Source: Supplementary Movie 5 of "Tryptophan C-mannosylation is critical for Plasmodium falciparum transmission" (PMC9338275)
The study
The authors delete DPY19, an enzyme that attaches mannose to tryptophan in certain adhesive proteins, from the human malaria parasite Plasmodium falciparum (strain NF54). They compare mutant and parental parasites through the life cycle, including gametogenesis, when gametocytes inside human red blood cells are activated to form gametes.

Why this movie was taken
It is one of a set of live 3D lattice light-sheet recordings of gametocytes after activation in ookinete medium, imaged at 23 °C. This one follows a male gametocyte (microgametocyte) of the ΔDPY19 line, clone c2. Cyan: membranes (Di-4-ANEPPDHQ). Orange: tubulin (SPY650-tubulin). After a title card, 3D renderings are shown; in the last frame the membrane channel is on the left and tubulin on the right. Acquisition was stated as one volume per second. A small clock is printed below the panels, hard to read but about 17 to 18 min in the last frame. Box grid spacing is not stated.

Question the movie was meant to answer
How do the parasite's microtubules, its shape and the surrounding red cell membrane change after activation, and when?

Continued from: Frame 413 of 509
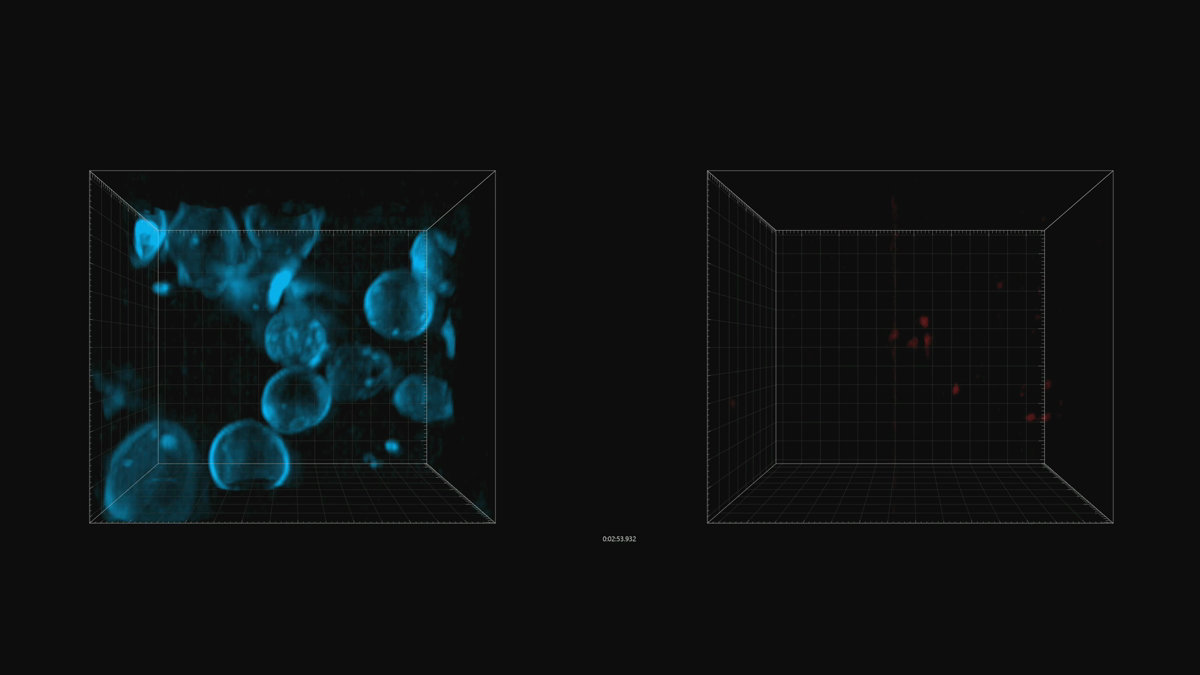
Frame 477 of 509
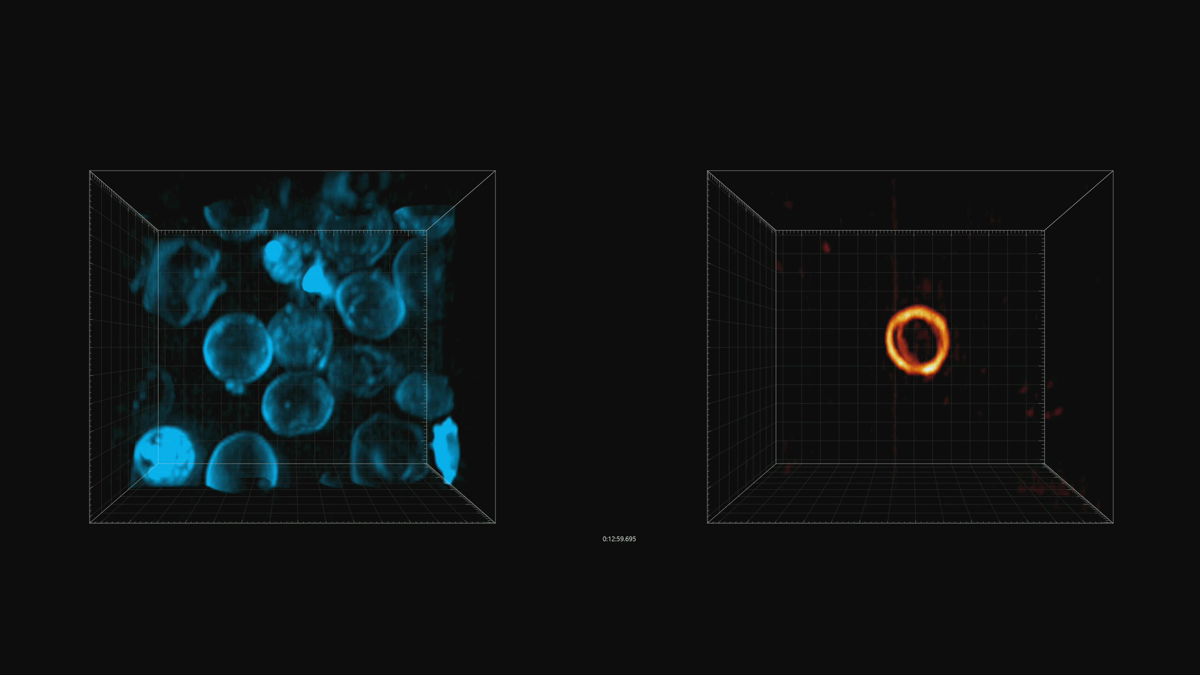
Viewed alone, tubulin shows the male building its axonemes in stages, with little matching change in its membranes. Separate foci become short thick streaks by about 4:37, a basket of curved strands by 6:12 and a nearly complete ring by 7:56. The ring reaches its full width by about 9:41, with a thin inner strand still distinct, but keeps thickening and brightening: displayed tubulin rises by a further two-fifths or so by 12:59, while weak spots in neighbouring cells stay constant. Growth or packing of axonemes within a fixed outline would explain this, though slow dye binding may contribute. The basket stage suggests that several axonemes grow and bend separately before packing together. In *P. berghei*, axonemes wind around the nucleus in both directions as one band (PMC10719364), and a ring with an inner strand is how such a band would look almost end-on.

Membrane signal alone shows the male still round and patchy inside, with no gap or lifting envelope. Its membrane outline is about as wide as the ring, so the axonemes probably press against its surface, leaving little room for a separate, swollen vacuole. A short bright membrane streak persists at its edge near two neighbours; it may be residual host membrane or a contact zone. The puncta and curved profiles seen at 2:54 become less distinct as the axonemes grow, perhaps through internal reorganisation.

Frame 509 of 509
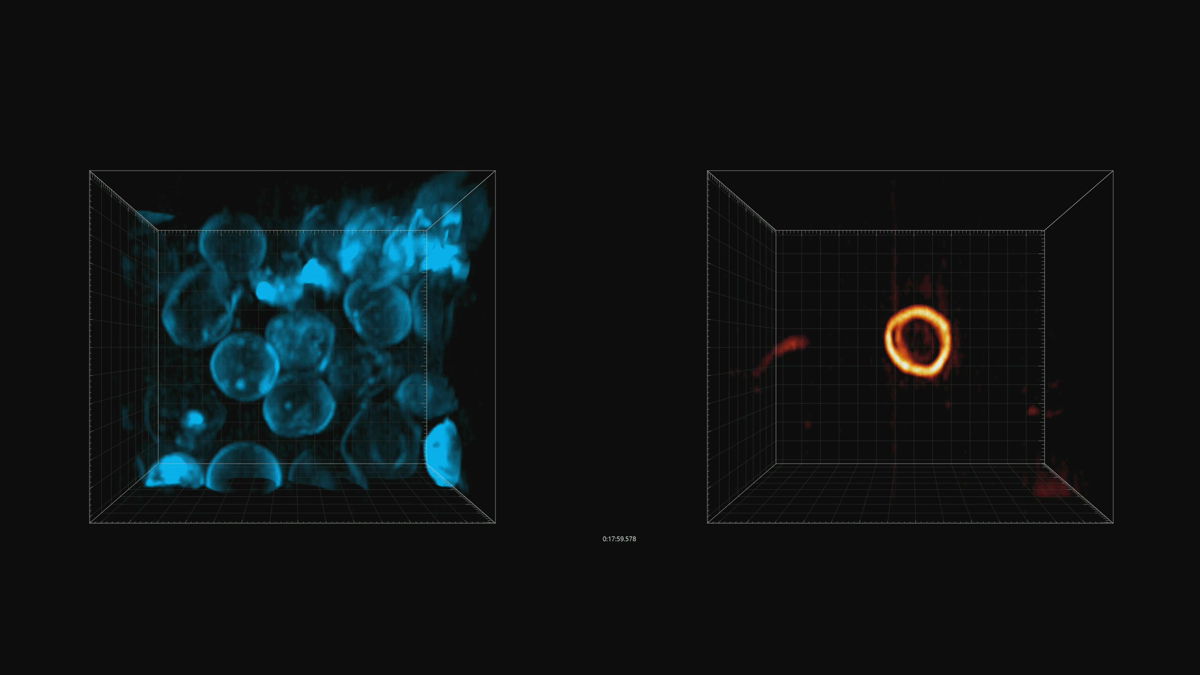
The male ends this sequence still arrested, its axonemes coiled inside a round cell. From 12:59 to 17:59 its tubulin ring and thin inner strand keep their size and place, though displayed tubulin rises by roughly another third, ever more slowly. Its membrane stays patchy, and the bright streak at its edge persists, with no lifting envelope, gap or flagellum. This replays times already described, so it confirms the arrest without testing it again.

The adjoining red cell turns, bringing its edge spots onto its visible face, while the male keeps its orientation. Bright membrane clumps drift in from the volume's far corner, away from the male, and are not its shed host membrane.

The loose tubulin appears as separate pieces, then a rod, an S-shaped wave of about 11 µm at about 17:00 and a shorter arc. No clear membrane strand matches it, so it may be a bare axoneme or a microgamete whose thin membrane is too dim to see.

This DPY19-deficient male therefore assembles axonemes but does not release them. The failure cannot be assigned to DPY19 from this cell: the authors' companion recordings include a parental NF54 male that also builds axonemes without egress, and a male of this same mutant clone that does exflagellate. Nor does a still coil match MTRAP loss closely, since males lacking MTRAP form motile bundles (PMC5104695). The retaining membrane remains unidentified.

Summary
A *P. falciparum* male gametocyte must round up, replicate its genome, assemble eight axonemes inside its cytoplasm, break the vacuole and host red cell membranes, then release motile gametes. This ΔDPY19 male drifts in from about 2:00, oval while settling and nearly round, a little over 5 µm across, by 2:24, with several separate tubulin foci. From about 3:12 the foci begin to lengthen into streaks, and by 5:24 into curved bands beneath its surface. By 7:54 they form a nearly closed ring, probably several axonemes bent and packed together because they outgrow the cell. The ring reaches its full width by about 9:48 and holds it to 24:47, but its tubulin signal nearly doubles by 18:00 and levels off only at about 21 minutes. No flagellum, membrane gap or shaking appears in those fifteen minutes. The separate-channel replay shows the same events up to 17:59. This mutant male therefore assembles axonemes extensively but fails to release them. Companion recordings show that a parental NF54 male can fail in the same way and that another male of this mutant clone exflagellates at about 13 minutes, so this cell alone does not tie the failure to DPY19.

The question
Partly answered. Microtubules are clearest: foci (frame 107) become streaks (111), curved bands (129), a near-complete ring (151) and a thickening coil (169–285), which persists to frame 307. Frames 413–509 show the tubulin alone. For shape, the male is oval while settling and then stays round; at most the end of rounding was seen, and tilt could mimic it. The red cell membrane is least clear: no rupture or lifting envelope is visible, only a bright streak on one flank. In the parental recordings, shed or partly peeled red cell membrane can be seen beside the male, and here it is not, but the dye does not separate closely apposed membranes, so host membrane could be intact, tightly apposed or already altered. Clock times may not count from activation. Males in the companion recordings exflagellate between roughly 10 and 16 minutes on their clocks, so 24:47 favours failure over delay.

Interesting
The coil looks mechanically quiet: it shifts by less than 0.1 µm between samples and its neighbours are not jolted (frames 181–305), whereas the mutant male that exflagellates rocks and changes shape visibly beforehand. Males lacking MTRAP are trapped yet form motile axoneme bundles (PMC5104695). Failure of motility activation may therefore contribute here, beyond or instead of an MTRAP-like membrane block; light damage or poor viability could also explain it. Confidence is moderate for stillness and low for cause. High-speed imaging, and opening the enclosing membranes mechanically or with a mild detergent, would test this.

Tubulin keeps accumulating for about ten minutes inside a ring of fixed width, while weak tubulin spots in other cells stay constant (frames 169–276, 477–509). Axonemes may still lengthen or pack into a band around the nucleus, as in *P. berghei* (PMC10719364), or the dye may bind slowly to finished ones. Confidence is moderate for the rise and low for its cause. Expansion microscopy at fixed times, with tubulin, basal body and DNA labels, could count and measure axonemes.

A loose tubulin filament of about 11–13 µm bends repeatedly at the volume's edge while the adjoining red cell stays in place (frames 235, 272, 503). It is probably a free microgamete or another male's flagellum, which would agree with the incomplete block in this clone, but its source is unseen. Confidence is moderate for a flagellum and low for its origin. A wider field, DNA staining and counts of released gametes in mutant, parental and complemented lines would help.

